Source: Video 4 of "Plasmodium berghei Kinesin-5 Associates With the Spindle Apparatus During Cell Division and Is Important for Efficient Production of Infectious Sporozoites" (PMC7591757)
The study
The authors delete the kinesin-5 gene, or tag the protein with GFP, and follow the parasites through the mouse and mosquito stages of the life cycle to ask where kinesin-5 is and what it does.

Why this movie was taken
It is part of the motility tests on sporozoites, the stage that a mosquito passes to a new host. This one lacks kinesin-5 (Δkinesin-5). It was isolated from the salivary glands of Anopheles stephensi mosquitoes 21 days after infection, mixed with Matrigel and placed under a sealed cover slip. A companion movie shows a control (WT-GFP) sporozoite in Matrigel. Single panel, differential interference contrast (grey, no fluorescence shown), 63x objective. The methods give one frame every 2 s for 100 cycles; no clock is printed. The length of the white scale bar is not stated for the movie (5 µm in the related figure).

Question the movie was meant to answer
Does a salivary gland sporozoite without kinesin-5 move in Matrigel, and if so, how?

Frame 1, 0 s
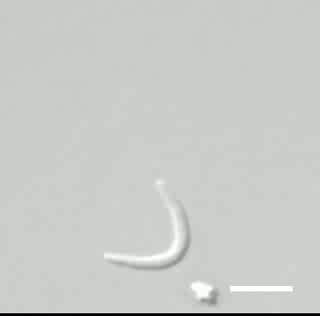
A single salivary gland sporozoite lies in Matrigel, its body bent into an open crescent with both ends tapered. If the bar is 5 µm, the cell measures roughly 13 µm along its arc, a normal sporozoite size. So this parasite, despite lacking kinesin-5, has built the typical elongated, curved shape, which in sporozoites is supported by subpellicular microtubules and the inner membrane complex beneath the plasma membrane.

From other work, sporozoites glide without cilia or crawling protrusions. Micronemes at the apical end secrete adhesins such as TRAP, and myosin A, anchored to the inner membrane complex, drives short actin filaments coupled to them rearward, pushing the cell forward apical end first. The curvature typically yields circles on flat surfaces and helical paths in gels (PMC12884444, PMC8033522). Kinesin-5 is a microtubule motor best known from mitotic spindles, so it is not an obvious part of this machinery; the movie asks whether gliding survives its loss, or whether a cell formed without it is indirectly impaired.

One frame cannot show whether the sporozoite is moving, or which end is apical. The fainter end, toward the open gel, may tilt out of the focal plane or may simply lie along the direction in which DIC gives little contrast; a single frame cannot separate the two.

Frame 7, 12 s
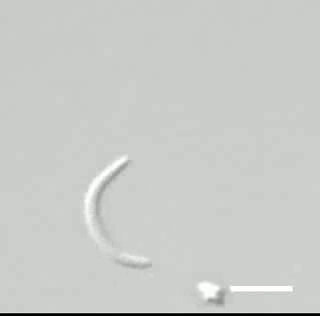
The sporozoite is gliding, so loss of kinesin-5 has not abolished motility in this cell. One end leads, presumably the apical end, and turns through roughly 135° as the body follows almost the same curved path, concave side inward. Both ends advance together about 9 µm in 12 s (if the bar is 5 µm): near 0.5 to 0.6 µm/s at first, then about 0.9 to 1.2 µm/s after 6 s. That is far more than the slight drift of nearby debris, and fits myosin A pulling on adhesins bound to the gel.

The tight bend stays nearly fixed in the gel while the body slides through it, then opens as the rear passes, so the cell flexes to its track rather than turning as a rigid crescent. The speed-up accompanies this, perhaps because a rear adhesion let go.

The rear, faint at 0 s, gains contrast as it swings to another orientation, while the stretch behind the front fades on reaching that first orientation. DIC shear explains both, so no part of the body need have left the focal plane and a helix is not shown yet.

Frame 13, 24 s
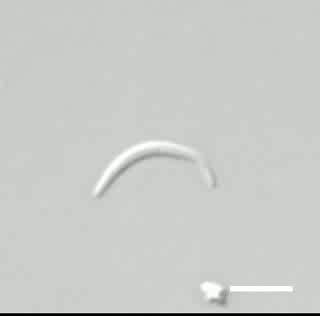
The kinesin-5-deficient sporozoite keeps gliding the same way round, its front turning another 100° or so, which makes about two-thirds of a turn since the start. Both ends advance nearly 9 µm (if the bar is 5 µm), so its motor system sustains directed movement. The pace is uneven: about 1 µm/s at first, roughly 0.4 µm/s around 16 to 18 s, then 0.6 to 0.8 µm/s. In other work on glass, adhesion turnover gives sporozoites stick-slip gliding; something similar may happen here, but the two ends slow together, so a stuck rear alone is not clearly the cause.

The body again slides along a track of about 5 µm radius. By 24 s the leading end has bent sharply inward, perhaps following a gap in the gel or gripping a new adhesion site.

The front fades as it points along the rear's earlier faint orientation, supporting the DIC explanation. A flat circle and a shallow helix both remain possible.

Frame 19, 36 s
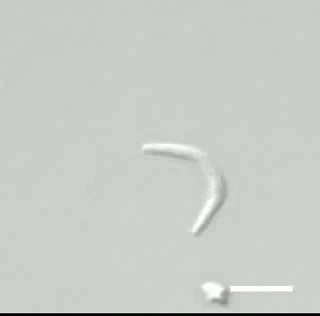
The mutant sporozoite keeps gliding the same way round but loses speed, from about 0.7 µm/s to about 0.3 µm/s (if the bar is 5 µm). The front advances roughly 4 to 5 µm and turns another 70° or so, for about five-sixths of a turn in total.

The front slows first: between 30 and 34 s it makes only about 0.2 µm/s while the rear still moves at 0.3 to 0.4 µm/s. The body just behind the front bows outward into a second bend, as expected if myosin A force along the body outpaces a front that meets denser gel or a firm adhesion. The front regains some speed by 36 s, so it is hindered rather than stuck.

The sharp bend seen at 24 s stays put in the gel while the body slides around it, supporting a local gap or grip there and showing how flexible the pellicle is. Slow phases are also known in wild-type sporozoites, so this one cannot be blamed on kinesin-5 loss.

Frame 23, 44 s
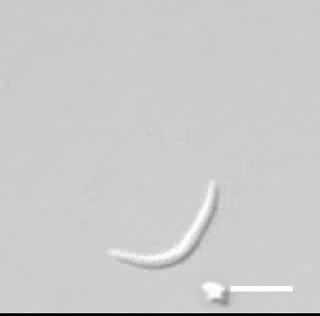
The kinesin-5-deficient sporozoite recovers from its slow phase and accelerates smoothly: its front goes from about 0.6 to 1.5 µm/s and its rear from about 0.4 to 1.3 µm/s (if the bar is 5 µm). The slowdown was therefore reversible, and the motor system can still reach its earlier top speed.

The front picks up first, and the bow behind it eases inward and smooths out by 42 s. This fits a front that was held back and then freed, probably by adhesin release or shedding or by reaching looser gel, so that myosin A force again becomes forward travel. The movie cannot separate these.

The older sharp bend stays in place until the rear slips past it, then the cell regains a smooth crescent. The front turns another 80° or so, completing roughly one full turn the same way round. At 44 s nearly the whole body is sharp, with its arc length preserved, so any helical tilt here is slight.

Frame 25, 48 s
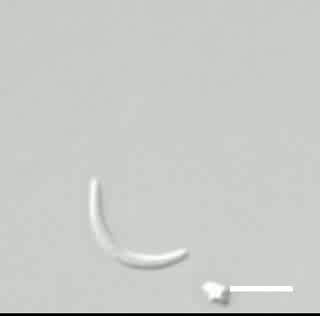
The kinesin-5-deficient sporozoite reaches its fastest glide so far, both ends moving at about 1.8 µm/s before easing to about 1.2 µm/s by 48 s (if the bar is 5 µm). That peak exceeds the top speed I gave earlier and lies within the 1 to 2 µm/s commonly reported for wild-type sporozoites, so the actomyosin motor in this cell can work at full pace without kinesin-5.

The two ends now keep step, with no outward bow and no change in body length. This fits adhesins along the cell binding and releasing fast enough that neither end is held back, though adhesion is not visible here. The front turns another 80 to 90°, about one and a quarter turns in total, and the rear follows through the same bend and straightens beyond it.

The front fades at 46 s but regains contrast by 48 s, while the part behind it fades at the same orientation, again favouring DIC shear over tilt.

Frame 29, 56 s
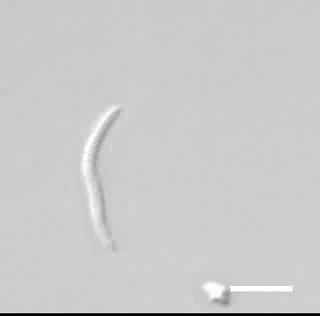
The kinesin-5-deficient sporozoite slows again and its front is pushed off the circular course, but it then steers back and speeds up. Both ends drop to about 0.4 to 0.5 µm/s by 50 s, then climb to about 1.4 µm/s by 56 s (if the bar is 5 µm). During the slow phase the front veers outward by roughly 20°, briefly giving the body an S shape, then hooks inward by 54 s.

Probably the front met denser gel or an off-axis adhesion, while myosin A along the body kept pushing. This reversed bend is local and short-lived: by 56 s the front half is a smooth arc again, with body length unchanged. That fits an elastic pellicle whose preferred curvature returns when the load is gone, although renewed steering by adhesion could look the same.

The rear follows the front's path and the turning sense never reverses, but net turning is only about 40°, so the new loop lies outside the old one. In other work, gel and tissue also deflect wild-type sporozoites.

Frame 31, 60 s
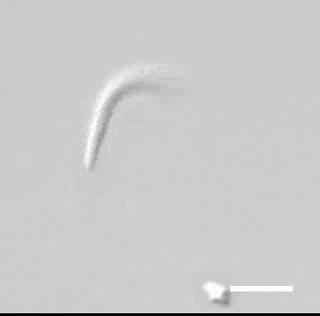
The kinesin-5-deficient sporozoite surges forward and appears to steer its front out of the focal plane, the first good sign that it is gliding in three dimensions. The rear moves at about 2.2 µm/s until 58 s, the fastest yet, then slows to about 1.1 µm/s (if the bar is 5 µm). The front keeps pace during the surge, then advances less, though its blurred tip makes this uncertain, and motion in depth would make these in-plane speeds underestimates.

The front broadens and its edges spread apart while the rear stays sharp. At 58 s it lies at an orientation that gave crisp contrast at 56 s, so DIC shear cannot explain this loss; the slight tilt I inferred at 44 s no longer describes the path.

The front turns another 50° or so the same way round, and the rear straightens beyond the old bend. Curved gliding plus movement in depth fits the helical paths known for wild-type sporozoites in gels, but one excursion does not establish a helix.

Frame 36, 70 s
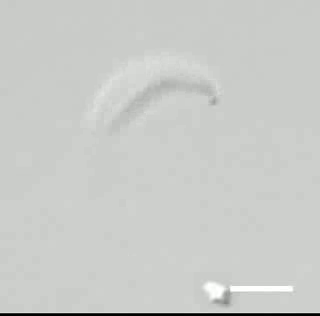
The kinesin-5-deficient sporozoite now arches through the depth of the gel: its front returns toward the focal plane while the rest of the body passes out of it. The front tip sharpens from 64 s and is crisp by 66 to 68 s, when the rear tip is also sharp but the middle is broadly blurred. By 70 s the rear has blurred too. Nearby debris keeps its focus, so refocusing does not explain this. The body's projected arc also shortens, as expected for a flexible cell curved in depth. This strengthens the case for three-dimensional gliding, though one arch is not yet a helix, and its direction up or down is unknown.

The cell slows again: its rear drops from about 0.8 µm/s to 0.1 to 0.3 µm/s, its front to below 0.2 µm/s by 70 s (if the bar is 5 µm). Motion in depth hides some travel, but the rear tip stays in focus from 62 to 68 s, so part of the slowing is real, perhaps from tight bending or gel resistance. The front still turns the same way.

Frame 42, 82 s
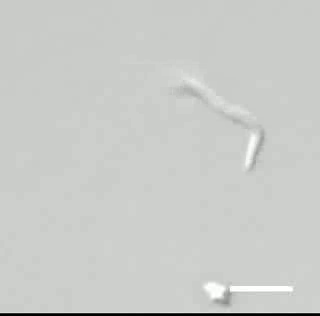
The kinesin-5-deficient sporozoite breaks out of its slow phase and slides back toward the focal plane, front first. Its front creeps at about 0.25 µm/s until 72 s, jumps to about 1 µm/s, holds near 0.7 µm/s, then eases to 0.4 µm/s by 82 s (if the bar is 5 µm). As the front advances, the middle follows it and sharpens while the rear remains blurred, so the body is drawn along the front's path through depth. This supports the arch, though not yet a regular helix. The thin, faint front at 74 to 76 s may mostly reflect its alignment with the DIC shear.

The front veers outward at 72 to 76 s, then turns sharply the usual way. By 82 s the body has a kink of roughly 80°, which shifts only slightly as the cell slides around it. Probably the front squeezed through a gel gap or gripped a firm adhesion, with actomyosin force bending the flexible pellicle.

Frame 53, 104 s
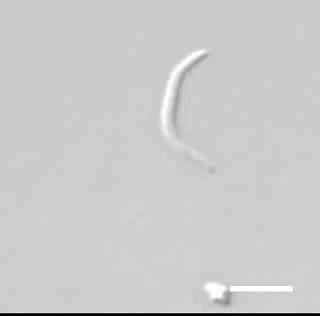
The kinesin-5-deficient sporozoite settles back into steady, almost planar circular gliding after its excursion through depth. Both ends advance at about 0.6 to 0.8 µm/s until 102 s, then speed up to about 1.1 to 1.2 µm/s by 104 s (if the bar is 5 µm). Because they keep step, adhesion turnover along the body is probably well matched to actomyosin force, without the earlier hindrance at the front.

The 82 s kink gives way by 90 s to a smooth, tight curve as the body slides through, so that sharp bending was local and reversible. The front turns another 210° or so the same way round, over two turns in total, with outward waviness behind it from about 92 to 98 s.

The rear sharpens and the body's projected length returns to about 12 to 13 µm, so most of the cell lies near the focal plane again. Front, middle and rear each fade in turn at one orientation, as DIC shear predicts. One excursion through depth followed by a return to planar circling is too little to call a helix, and does not exclude one.

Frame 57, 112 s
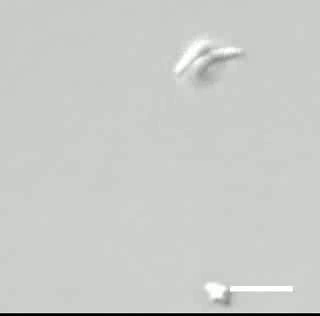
The kinesin-5-deficient sporozoite's front stalls while the rest of the cell keeps driving forward, folding the body into a tight loop. Until 106 s both ends glide at about 1.3 µm/s (if the bar is 5 µm). Over the next 6 s the front tip stays within about 1 µm, slipping back slightly by 110 s, while the rear covers nearly 7 µm of its track at about 1.1 to 1.2 µm/s. Earlier slowdowns involved both ends.

The body bows outward behind the front at 108 s, and by 112 s front and rear segments lie side by side, with the two ends only 5 to 6 µm apart. The front tip stays sharp in every frame, so it has not itself travelled round a turn in depth; the body behind it takes up the length that the rear feeds in. Probably the front is held by dense gel or a firm adhesion, and actomyosin force buckles the flexible pellicle.

The gap at 108 s may reflect DIC shear, but the broad blur afterwards shows that the buckling body leaves the focal plane, so the cell is bending in depth again.

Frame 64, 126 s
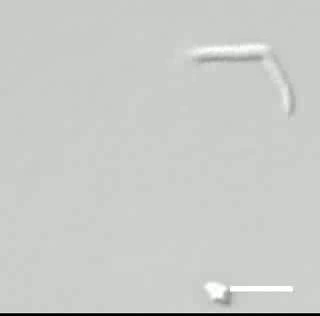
The kinesin-5-deficient sporozoite works its body through the loop that formed behind its held front, and then straightens. The rear end slips around the ring, behind the crossing front segment and then through the blurred far side, until the loop has nearly unwound by 126 s. The blur and the crossing show that the loop runs through depth. Because the front tip stays sharp and creeps only slightly until 116 s, the loop was probably made by buckling of the driven body rather than by a front steering round a helical turn.

The loop is only about 1.5 µm in radius (if the bar is 5 µm), against about 5 µm earlier, so the microtubule-supported pellicle tolerates strong bending and then straightens. Once formed, it served as a track that the rest of the body followed.

The front makes about 0.2 µm/s until 116 s, then advances at roughly 0.4 to 0.8 µm/s, so it has come free and forward gliding has resumed. It next turns sharply the same way round, and this bend of about 70° stays fixed in the gel from 122 s while the body slides through.

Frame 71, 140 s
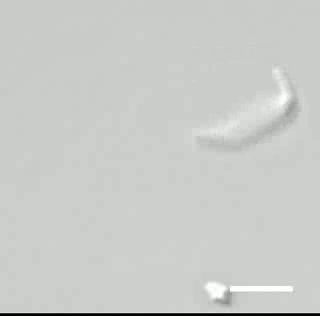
The kinesin-5-deficient sporozoite dives out of the focal plane again as it rounds the next turn, then steers back. The front blurs from 128 s, and by 136 s the whole front part is broad and faint while the rear stays crisp. By 140 s the tip narrows and sharpens ahead of a blurred middle, as in the arch near 70 s. Projected length falls from about 12 to about 11 µm (if the bar is 5 µm), as expected if part of the body runs through depth. After the earlier arch and loop, this makes out-of-plane bending recurrent, closer to an irregular helix than to flat circling.

The rear slides through the older bend, which then smooths out, while a new bend of about 80 to 90° holds nearly fixed in the gel. The rear advances at about 0.3 to 0.6 µm/s, reaching roughly 0.8 µm/s at the end, so the cell is driven forward throughout. The front turns another 100° or so the same way round. Whether gel gaps or the cell's own chirality sets the path remains open.

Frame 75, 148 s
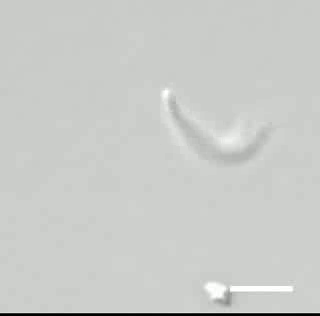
The kinesin-5-deficient sporozoite frees its front and draws its body around another turn, then slows sharply. From 140 to 142 s the front gains only about 0.4 to 0.5 µm/s while the rear glides at about 0.8 µm/s, and the body behind the front bows outward by about 1 µm (if the bar is 5 µm). Probably actomyosin force again outpaced a hindered front, although motion in depth could hide some of its advance. The front then makes about 0.8 µm/s and the rear 0.8 to 0.9 µm/s, before both fall to about 0.2 to 0.5 µm/s by 148 s.

The rear slips out of the older bend by 144 s. A new bend of about 90° stays fixed in the gel as the body slides through, easing into an open crescent. The front turns about 70° the usual way.

The front tip is now sharp, while the rear blurs from 144 s, although it then lies at an orientation where DIC contrast is strong. The rear thus appears to follow the front's path through depth, supporting an irregular three-dimensional track.

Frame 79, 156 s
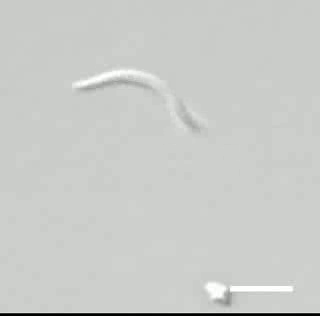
The kinesin-5-deficient sporozoite recovers from its brief slowdown and, for the first time, sustains a turn in the opposite sense. Its front moves at about 0.9 to 1.1 µm/s throughout, while the rear rises from about 0.6 to 0.9 to 1.1 µm/s (if the bar is 5 µm). The front bends outward by roughly 90° between 148 and 156 s, far more than earlier deflections, and the body slides through a fixed inflection as an S. At 156 s the front straightens slightly, perhaps starting to turn back.

The front is crisp and the rear still broadly blurred, so the cell is probably gliding out of depth into the focal plane. A helix of constant handedness seen from the side also projects as alternating curves, so the cell need not have reversed its chirality. Deflection by the gel, or rolling about its long axis, could also do this. Either way, actomyosin drive carries the flexible body through both bends without loss of length.

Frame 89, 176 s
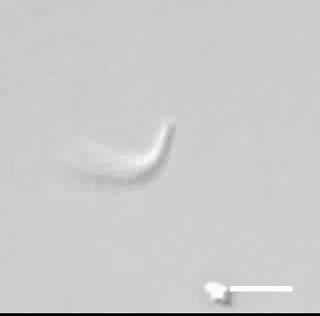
The kinesin-5-deficient sporozoite keeps circling in the reversed sense, so the turning back I suggested at 156 s did not follow. Its front turns another 230° or so, almost one full turn since 148 s, on a broad loop of about 4 to 5 µm radius (if the bar is 5 µm). A smooth turn lasting this long makes a brief deflection by the gel less likely. In other work, sporozoites in uniform gels follow helices that appear right-handed (PMC12884444); in a helix of constant handedness the apparent turning sense flips when the cell advances toward rather than away from the viewer, so this sporozoite may have redirected its helix without changing chirality. Rolling about its long axis remains possible.

The front dives at 160 to 162 s, passes the far side blurred, and is sharp again by 176 s as the rear blurs, so the body again arches through depth. The rear accelerates from about 0.6 µm/s to a surge of about 1.9 µm/s at 162 to 164 s as it follows the diving front, slows to about 0.3 µm/s between 166 and 170 s, then exceeds 1 µm/s, perhaps reflecting a rear adhesion that held and released.

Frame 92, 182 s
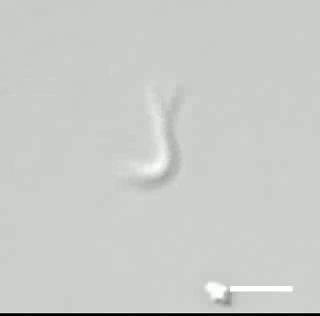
The kinesin-5-deficient sporozoite carries its front through the focal plane and out of it again, while its rear is drawn around a tightened bend. The front tip, sharp at 176 s, has edges that begin to part at 178 s and spread clearly from 180 s, giving a forked look that reflects defocus, not a split tip. With the rear also blurred and the bend clearest, both ends now lie out of focus, and the projected length is only about 11 µm against 12 to 13 µm when flat (if the bar is 5 µm). Whether they tilt to the same side or opposite sides is unknown, so this could be an arch or a sloping helical segment.

Until 178 s the rear advances at roughly 1 µm/s but the front at only about 0.4 to 0.5 µm/s, and the bend bows outward by nearly 1 µm, probably because actomyosin force outpaced a hindered front. Both ends then make about 0.3 to 0.6 µm/s through the nearly fixed bend. The front turns another 30 to 40° in the reversed sense, completing about one turn since 148 s, then runs nearly straight.

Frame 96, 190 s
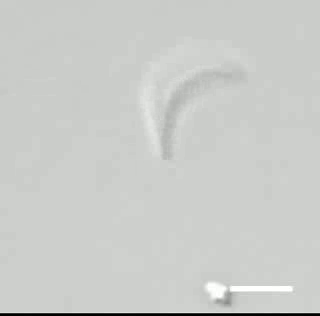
The kinesin-5-deficient sporozoite swings back into its original turning sense while gliding further out of the focal plane. Its front turns roughly 90°, opposite to the bend its rear is still rounding, so the body forms an S by 186 s. The rear slips out of the nearly fixed older bend by 188 s, leaving a single smooth arc. A helix seen from the side would alternate like this, but gel deflection or rolling could too, and one quarter-turn is not yet a sustained return.

The spread edges seen at the front now extend along most of the body and converge at the rear, while nearby debris stays sharp. The cell therefore probably slopes through depth, front farthest from focus, with the rear following the front's track.

Both ends accelerate, the front from about 0.6 to 1.1 µm/s and the rear from about 0.5 to 0.9 µm/s (if the bar is 5 µm; motion in depth is missed). Actomyosin-driven gliding thus remains strong after more than three minutes without kinesin-5.

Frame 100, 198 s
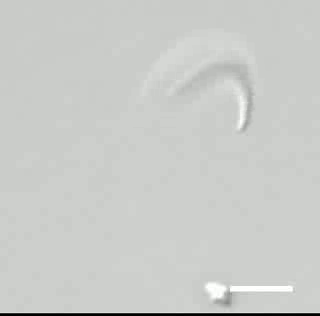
The kinesin-5-deficient sporozoite sustains its return to the original turning sense and glides back into the focal plane, front first. Its front turns another 100 to 110°, about 200° since 182 s, making a brief gel deflection less likely. The front tip sharpens from 194 s and is crisp by 198 s, while the middle stays blurred and the rear, nearer focus at 190 s, now has spread edges too. The rear thus appears to follow the front's path through another arch in depth, fitting an irregular helix, though rolling or gel gaps could also redirect the cell.

Both ends move at about 0.7 to 0.8 µm/s, slow near 196 s to 0.3 to 0.5 µm/s, then recover to roughly 0.7 µm/s (if the bar is 5 µm; the blurred rear is less certain).

Over about 200 s, this cell kept gliding without kinesin-5, consistent with an intact actomyosin motor and flexible pellicle. One cell cannot show whether average speed or the frequency of motility equals the control's.

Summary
Sporozoites glide when myosin A, anchored beneath the plasma membrane, drives actin-coupled adhesins rearward. That machinery is known from other work and is not visible here. This kinesin-5-deficient sporozoite has a normal-looking crescent shape, and its presumed apical end leads throughout. It circles almost in one plane from 0 to 56 s, completing about one turn by 44 s, with speeds from about 0.1 to 1.9 µm/s (mean about 0.8, if the bar is 5 µm). A surge near 58 s reaches about 2.2 µm/s and carries it out of the focal plane. It arches through depth (60 to 82 s) and returns to nearly planar circling (to 106 s). Its front then stalls and the driven body coils into a tight loop behind it, which unwinds by 126 s. Further excursions through depth follow, and it turns in the opposite apparent sense (148 to 182 s) before resuming the original one. The body repeatedly slides through bends that stay fixed in the gel and then recovers its curve. Slow phases are always reversible, so gliding persists to 198 s.

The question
Yes. This salivary gland sporozoite moves in Matrigel without kinesin-5, by sustained, one-directional, curved gliding at uneven speed. The movie answers this clearly for one cell: both ends advance along a shared track at 0 to 12 s, 44 to 48 s and 182 to 190 s. It answers how the path runs in three dimensions only partly. Defocus at 60 to 82, 110 to 126, 130 to 156, 160 to 176 and 178 to 198 s, while debris stays sharp, shows that the body runs through depth, but one focal plane cannot establish a regular helix. The companion control sporozoite moves in a similar way, circling, slowing at times to 0.2 to 0.4 µm/s and later leaving the focal plane. It is faster, about 1.4 µm/s on average from 16 to 78 s (if its bar is also 5 µm). One cell of each kind cannot show whether that difference, the path or the proportion of motile sporozoites depends on kinesin-5.

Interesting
1. The body bows outward behind a slowed front (30 to 34, 140 to 142 and 176 to 178 s), most strongly from 106 to 112 s, when the front tip stays in place while the rear advances nearly 7 µm. Force may be generated along the body while the front is held by gel or adhesion. The bowing is fairly certain, its cause less so. Fluorescent beads in the gel could map traction, with labelled TRAP showing adhesins.

2. The apparent turning sense reverses for over half a minute, then returns. A helix of fixed handedness heading the other way in depth could explain this, as could rolling or gel deflection. The control's early circles run opposite to this cell's, so the apparent sense alone says little about the mutation. The reversal is clear, the mechanism open. Fast volumetric imaging of mutant and control sporozoites would reveal true handedness.

3. The pellicle passes through a loop of about 1.5 µm radius and straightens again, suggesting an elastic cortex with a preferred curvature. I am moderately confident, because overlap and depth hide part of the loop. Microchannels or pillar arrays of set curvature, with labelled subpellicular microtubules, could test whether kinesin-5 loss alters flexibility.

